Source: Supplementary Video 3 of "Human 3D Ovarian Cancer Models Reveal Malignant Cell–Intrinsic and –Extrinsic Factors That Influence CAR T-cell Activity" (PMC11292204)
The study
The authors culture human high-grade serous ovarian cancer cells with primary human omental fibroblasts in collagen gels, add CAR T cells (engineered human T cells), and test what in the gel affects the T cells. One treatment tested is SB431542, a TGFβ receptor inhibitor, given while the gels mature.

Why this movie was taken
It is the control without inhibitor, paired with a movie of an inhibitor-treated gel. The gel contains G164 cancer cells and fibroblasts, cultured for 14 days before CAR T cells were added. Live gels were cut into 350 µm slices and imaged on a spinning-disk confocal at 37°C. Green: CAR T cells (ZsGreen tag). Red: EpCAM antibody, labelling the malignant cells. Blue: antibody to fibronectin, a matrix protein. Fibroblasts have no marker of their own. Single panel, scale bar 50 µm. The methods give one image every 30 s for 30 min, but the file's frame count does not match this exactly and no clock is printed. Which CAR (CD19, MUC1 or TnMUC1) is shown is not stated.

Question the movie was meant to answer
Where are the CAR T cells relative to the fibronectin and the malignant cells, and how, if at all, does each one move or change shape?

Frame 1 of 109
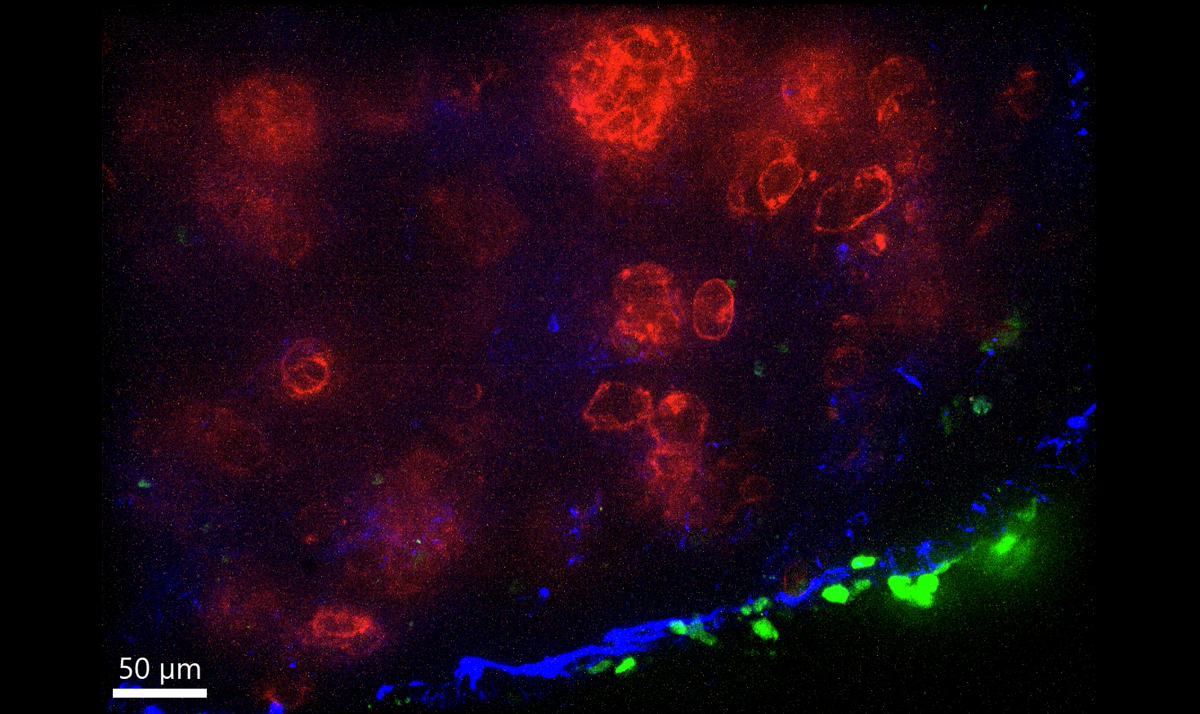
The gel is a small model of ovarian metastasis in omentum: malignant cells sit in collagen that fibroblasts have remodelled for 14 days, and CAR T cells must crawl in and touch their targets to kill them. EpCAM outlines malignant cells as single rings and as multicellular nests up to about 65 µm across, mostly well inside the gel. Fibronectin forms a nearly continuous band along the gel margin, with only scattered fragments deeper. The unmarked fibroblasts probably laid it down; in other tissues TGFβ drives them to assemble such matrix, which is why the paired movie blocks its receptor.

At this moment most CAR T cells are gathered at that margin. The brightest, some rounded and some clumped, lie against the outer face of the band, while a few overlap it or sit just inside where it thins. Several dimmer ZsGreen-positive bodies lie deeper; they may be T cells that entered, cells out of focus, or debris. One faint malignant cell lies right beside the band, but most nests have no bright T cell in contact.

This pattern fits a barrier, but one frame cannot separate blocked cells from cells still arriving, or held by adhesion to fibronectin through integrins. Their movement should help distinguish these.

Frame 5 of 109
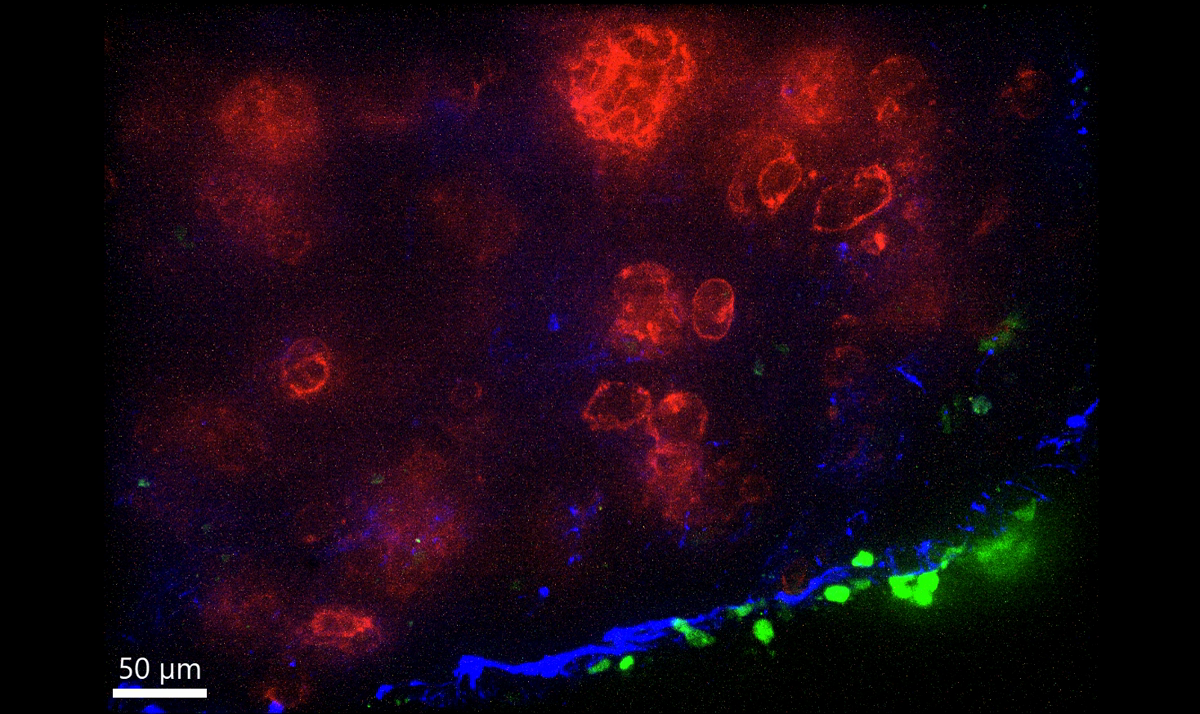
The CAR T cells at the margin are alive and actively remodelling their shape, but none crosses the fibronectin band in these one to two minutes. The cell just inside the band goes from elongated to compact and lobed, a cell on the outer face rounds up, and the neighbouring clump resolves into distinct rounded lobes. Beside the clump, a thin ZsGreen-positive process along the matrix becomes more irregular. Cell bodies shift by less than their own width, so this looks like probing in place, probably actin-driven protrusion and cortical contraction. The bright cell farther along the margin blurs, most likely by leaving the focal plane.

The malignant nests and fibronectin hold still, so these changes belong to the T cells, not to gel drift. Most of the dim deeper bodies also hold their shape, which makes active invasion there less likely; one faint spot beside an oval malignant cell disappears, by movement or loss of focus. Blockade and adhesion both remain possible.

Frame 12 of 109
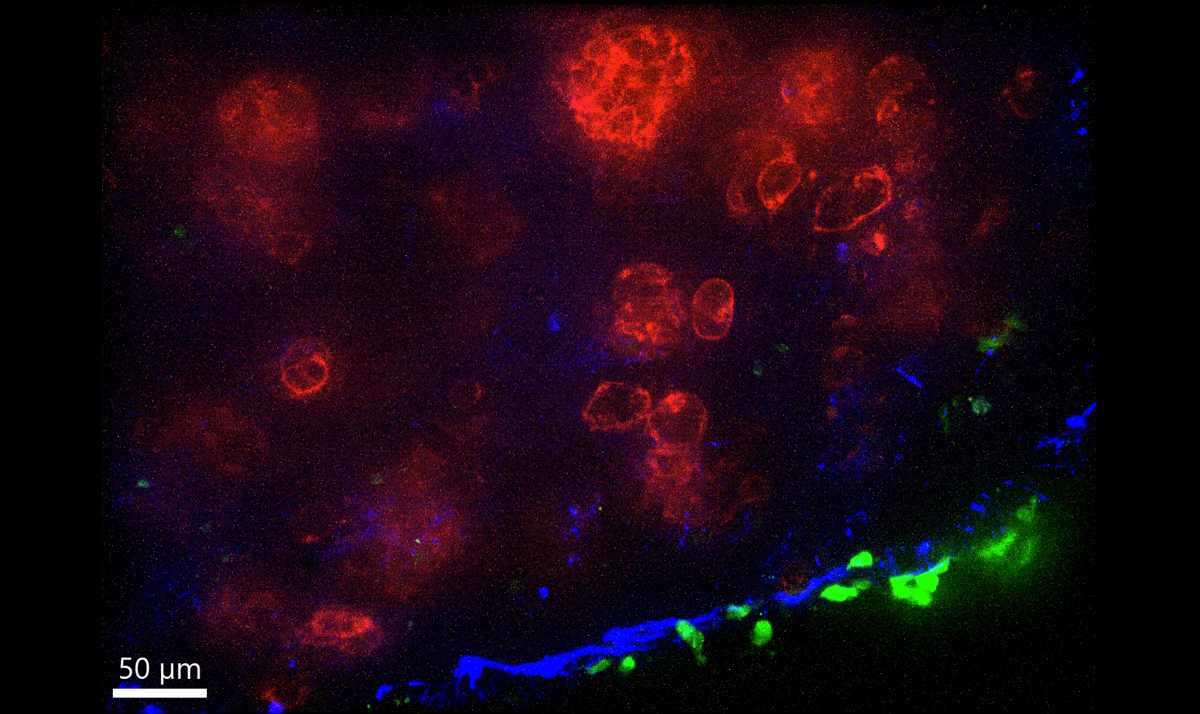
The marginal CAR T cells are now spreading and polarising along the fibronectin while staying at the margin, which looks more like crawling contact with the matrix than passive resting against it. A rounded cell on the outer face stretches parallel to the band until it abuts its smaller neighbour. The clump flattens against its strand and draws out a pointed corner, as the thin process beside it shortens and appears to merge into that corner. Farther along the band toward its thicker part, another T cell gathers its body at the fibronectin and leaves a narrow tail pointing away from the gel, probably a contracting uropod behind an adhesive front.

The cell just inside the band also tapers, but back toward the band rather than toward the nests. Over roughly one and a half minutes none crosses, and the malignant nests and fibronectin hold still. Integrin adhesion that guides cells along the matrix would fit, but so would a physical barrier deflecting motile cells sideways.

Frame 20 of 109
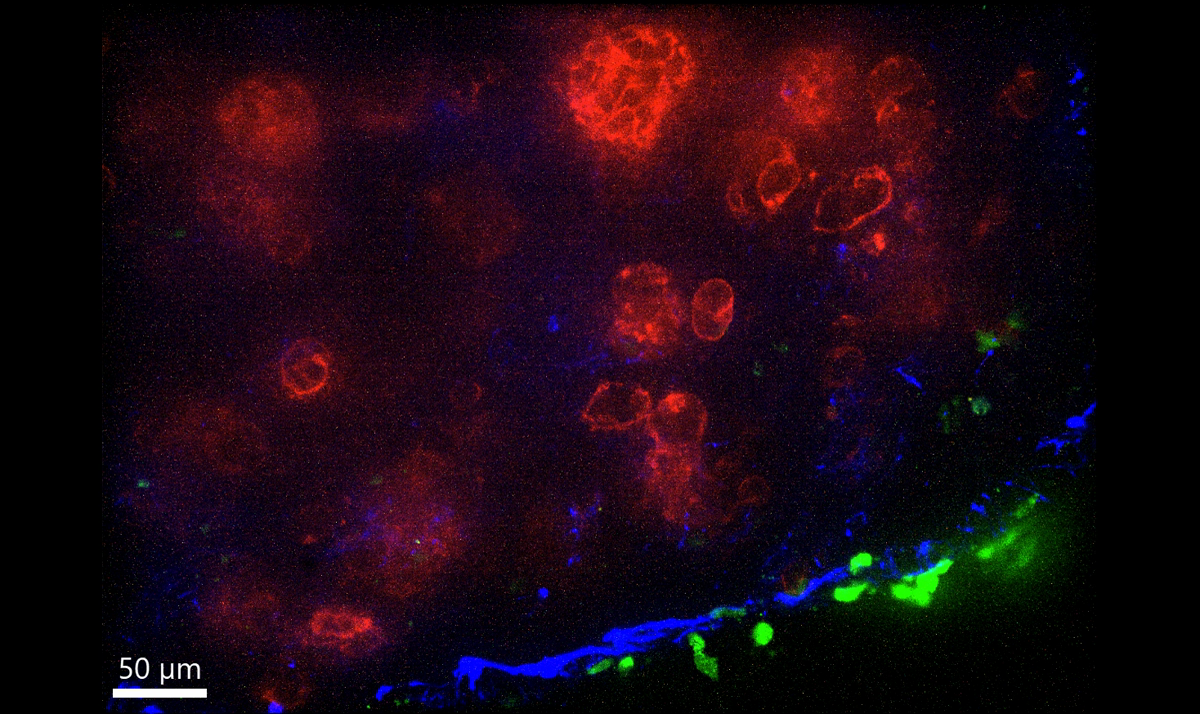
One CAR T cell now pulls most of its body away from the fibronectin, although its rear stays close to the band. Over about two minutes the cell with the narrow tail withdraws its inner end about 7 µm from its overlap with the band and swings its bulk roughly 15 µm outward, then starts to draw back. The projection I called a uropod now looks more like its leading end, and the thin, beaded neck is probably a still-adherent rear.

Its neighbour, at the thin part of the band, flattens into a strip and shifts about 6 µm along the matrix toward the thicker part. Following the strand this closely fits integrin-dependent guidance, although its dimming may mean it is partly leaving focus. The clump and the cells near it keep reshaping in place, and the nearby rounded cell stays put.

Deeper in, one dim ZsGreen-positive body becomes more angular and star-shaped, so it may be a living T cell that entered earlier. No cell crosses, and the malignant nests stay unchanged. Adhesion here holds cells loosely enough to let them slide, but blockade is still unproven.

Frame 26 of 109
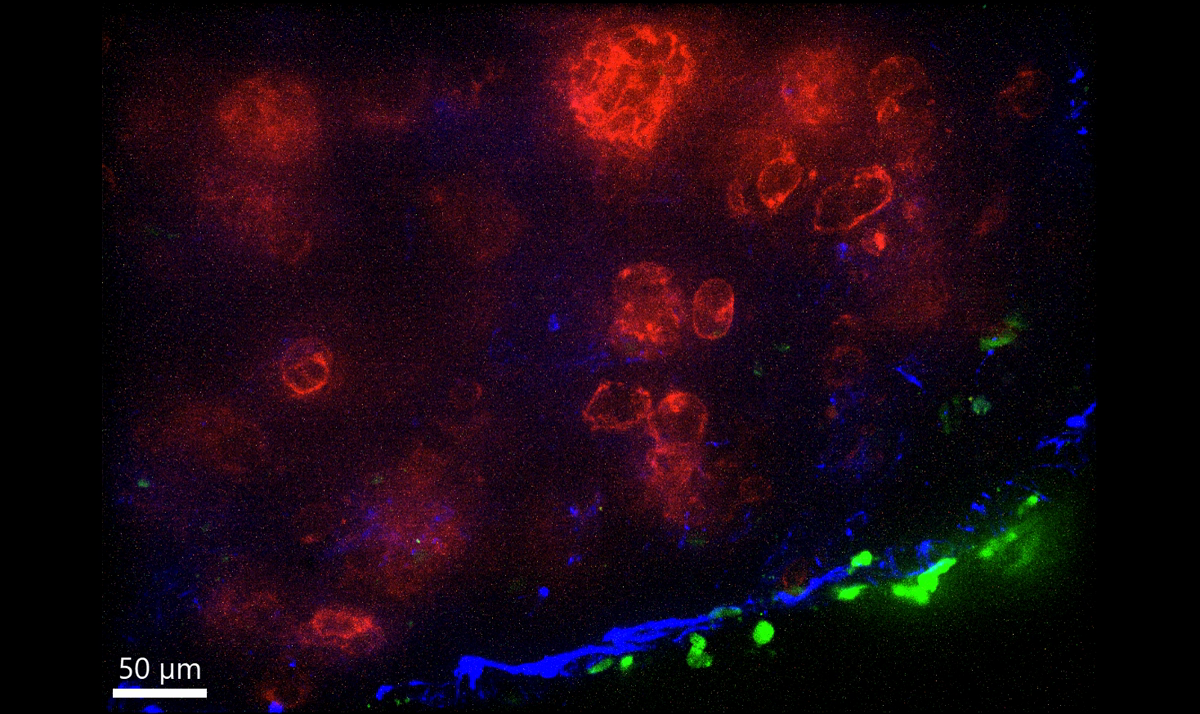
The CAR T cell that seemed to be leaving the fibronectin has not left. Over roughly one and a half minutes it retracts its outward end by about 6 µm, thickens its neck and gathers into a compact, lobed body still beside the band. Its outward shift was therefore probably a reversible extension. A still-attached rear and actomyosin contraction would explain the recoil.

Along the margin, the T cell next to the clump narrows from a lobed body into a spindle lying roughly parallel to the band. The clump also slims along its fibronectin strand, consistent with matrix-guided spreading, while the rounded cell stays put.

Deeper in, the star-shaped ZsGreen-positive body stretches lengthwise with little net movement, strengthening the case that it is a live T cell inside the gel. No marginal cell crosses, and the malignant nests keep their shape. Adhesion and a physical barrier both remain possible.

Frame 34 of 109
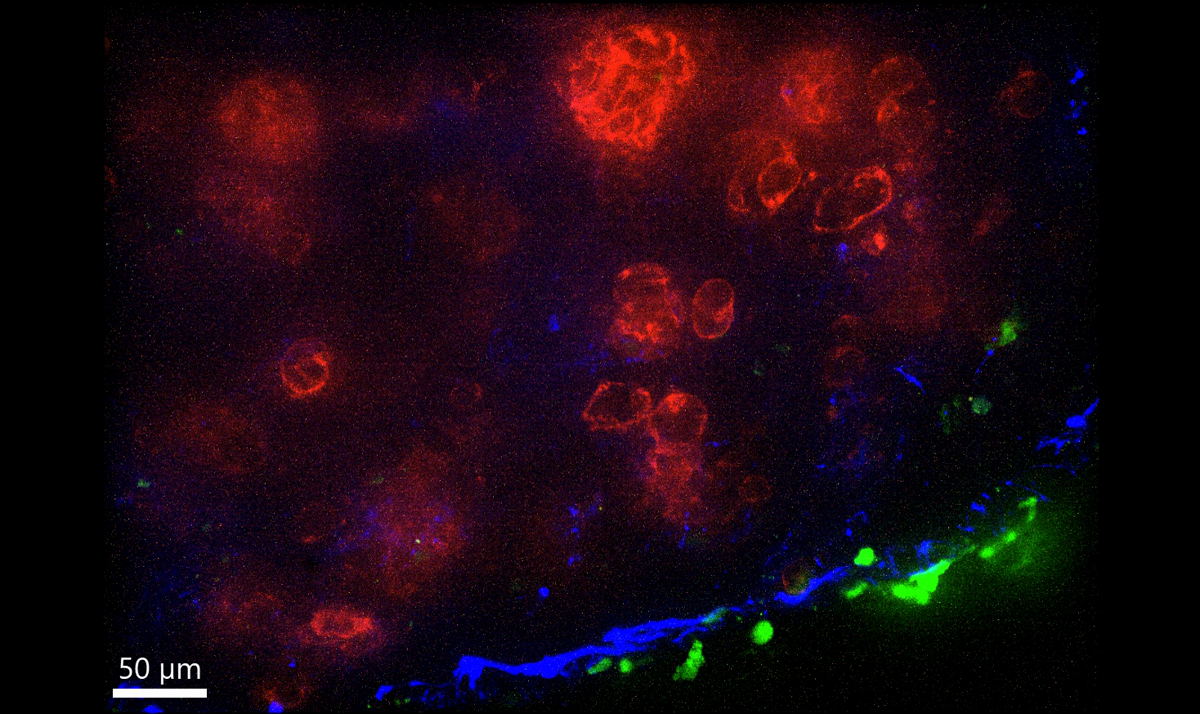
One malignant cell right beside the fibronectin band has ZsGreen signal overlapping its EpCAM ring, perhaps the first T cell–target contact here. A trace was present at the start and faded; over the last few minutes it has returned and strengthened, while the ring itself stays about as bright. A T cell could be pressing against or lying above or below the target, yet a focus shift, debris or weak autofluorescence could look the same, and the ring stays intact, so there is no evidence of killing.

The lobed CAR T cell on the outer face elongates outward again by about 6 µm over some two minutes, and its inner end draws back slightly from the band. Its neighbour, the strip-shaped cell, slides another 6 µm along the fibronectin toward the thicker part, so this cell makes steady sideways progress. The spindle near the clump thins and dims, while the cell just inside the band becomes compact without advancing.

The deeper star-shaped T cell gathers its body toward one end, showing that a cell within the gel can reshape, though it barely travels. No marginal cell clearly crosses.

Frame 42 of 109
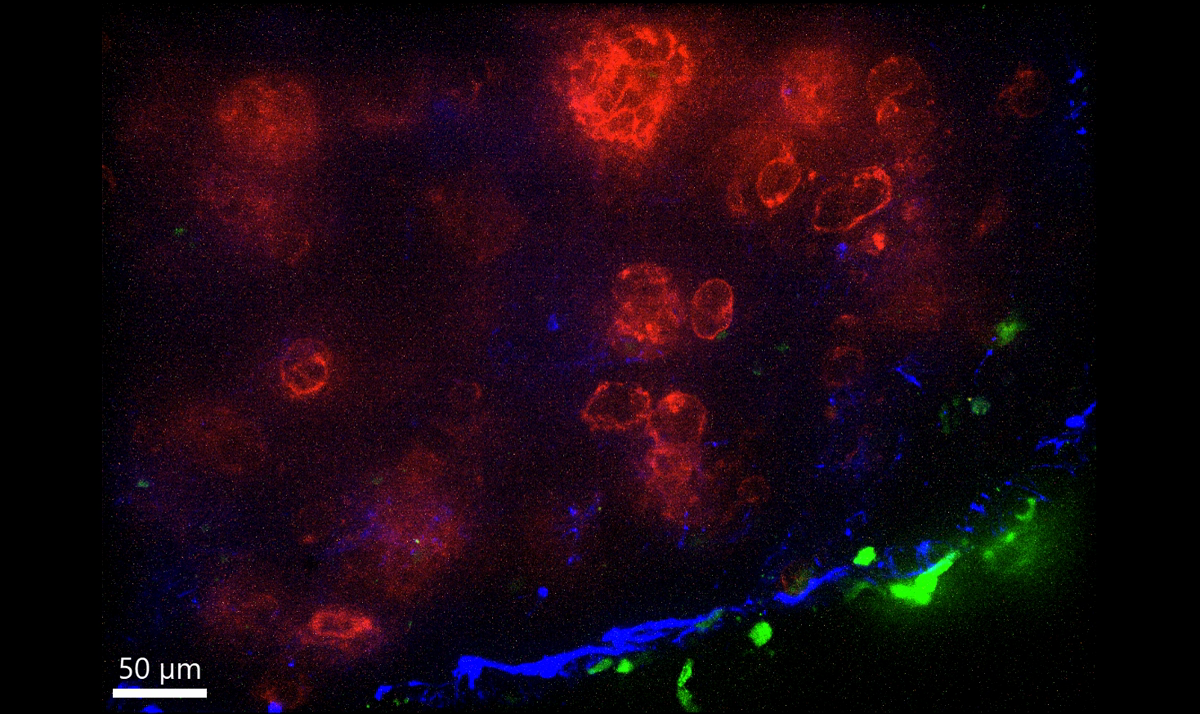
One CAR T cell now detaches from the margin and crawls away from the gel, so holding by fibronectin is reversible at least here. Over about two minutes, the lobed cell on the outer face stretches into a thin, curved body. Its far end advances at least 17 µm, reaching the edge of the imaged field, and its near end follows by about 11 µm, widening the gap to the band. A leading end pulling a released rear behind it fits amoeboid crawling. Its centre moves about 6 µm per minute, close to motile CD8 T cells in human ovarian tumour slices (PMC4600956). This outward journey shows that the cell is motile, but not why it turned away.

The clump draws a longer arm along its fibronectin strand while its base stays put, and no marginal cell enters. The spindle beside it fades together with cells farther along, probably a focus shift.

The ZsGreen overlap on the malignant cell at the band neither grows nor disappears, so contact remains possible. Deeper in, a patch of ZsGreen about 5 µm across comes up at the rim of an oval malignant cell, perhaps the edge of a second T cell, though it is too small to tell from a fragment. The malignant nests remain intact.

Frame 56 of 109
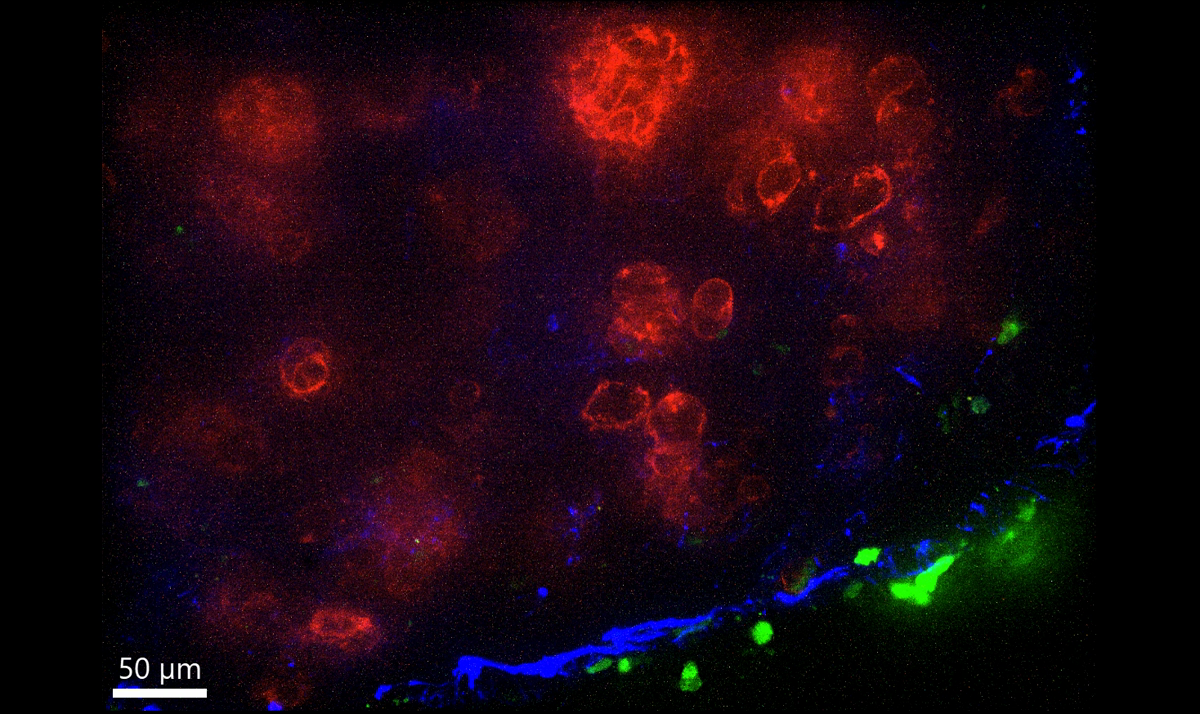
The CAR T cell that crawled off the margin does not keep going. Over about three and a half minutes it first stays elongated, reaching the edge of the imaged field, then pulls in its outer end by at least 10 µm and becomes a short, pear-shaped body, while its gel-facing end hardly moves. Loss of the leading protrusion with actomyosin contraction would explain this. "Detached" still fits the gap to the band, but the outward journey is not sustained migration.

The strip-shaped cell slides about 10 µm farther along the fibronectin, thinning as it follows a side strand on the outer side of the main band. It keeps to one strand and one direction, so contact guidance by the matrix is now the best reading, with flattening or a focus change explaining its dimness. The cell just inside the band, already past its outer face, throws out several short points and then stretches along the margin rather than toward the nests. The clump and rounded cell stay put.

ZsGreen persists at the malignant cell beside the band, next to a partial EpCAM arc, so contact remains possible but unproven. The nests stay intact. These T cells are motile yet gain no depth, through obstruction, matrix guidance or absent inward cues.

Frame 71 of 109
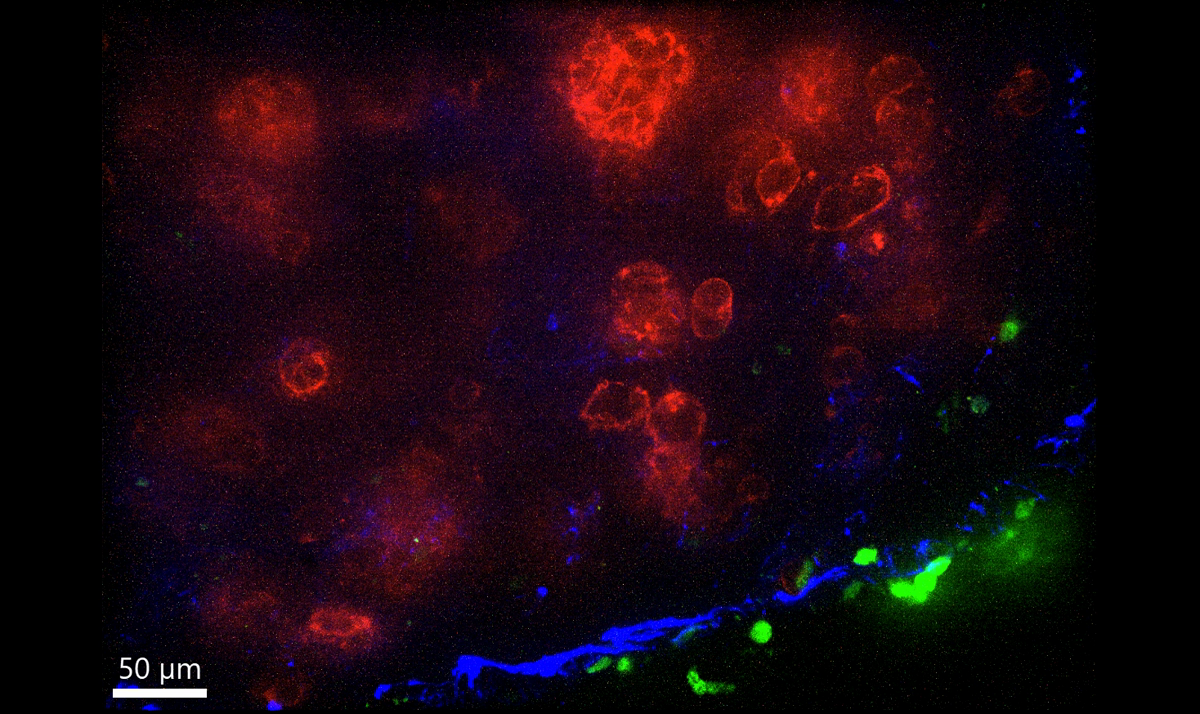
At the malignant cell beside the band, ZsGreen resolves into a distinct, elongated body alongside the EpCAM ring, on the gel side of the fibronectin. It becomes clear partway through this three-and-a-half-minute interval, then persists and reshapes, so a live T cell pressed against this target is now more likely than the debris or autofluorescence I considered. The ring keeps roughly its brightness and looks intact, so killing is not shown. The T cell rose into view beside the target without visibly passing the band, so it may have come from another depth.

The CAR T cell outside the band repolarises, but sideways rather than back toward its targets. It stays pear-shaped, tapers at its gel-facing end, then bends and extends a thin arm about 15 µm long while its bulk moves only a few micrometres. Contraction followed by a new actin-driven front would explain this, and may be the start of a turn.

The strip-shaped cell lingers along the outer fibronectin strand, advancing about 4 µm. The clump shortens its arm into rounded lobes, while the rounded cell and the nests hold still. No crossing was seen.

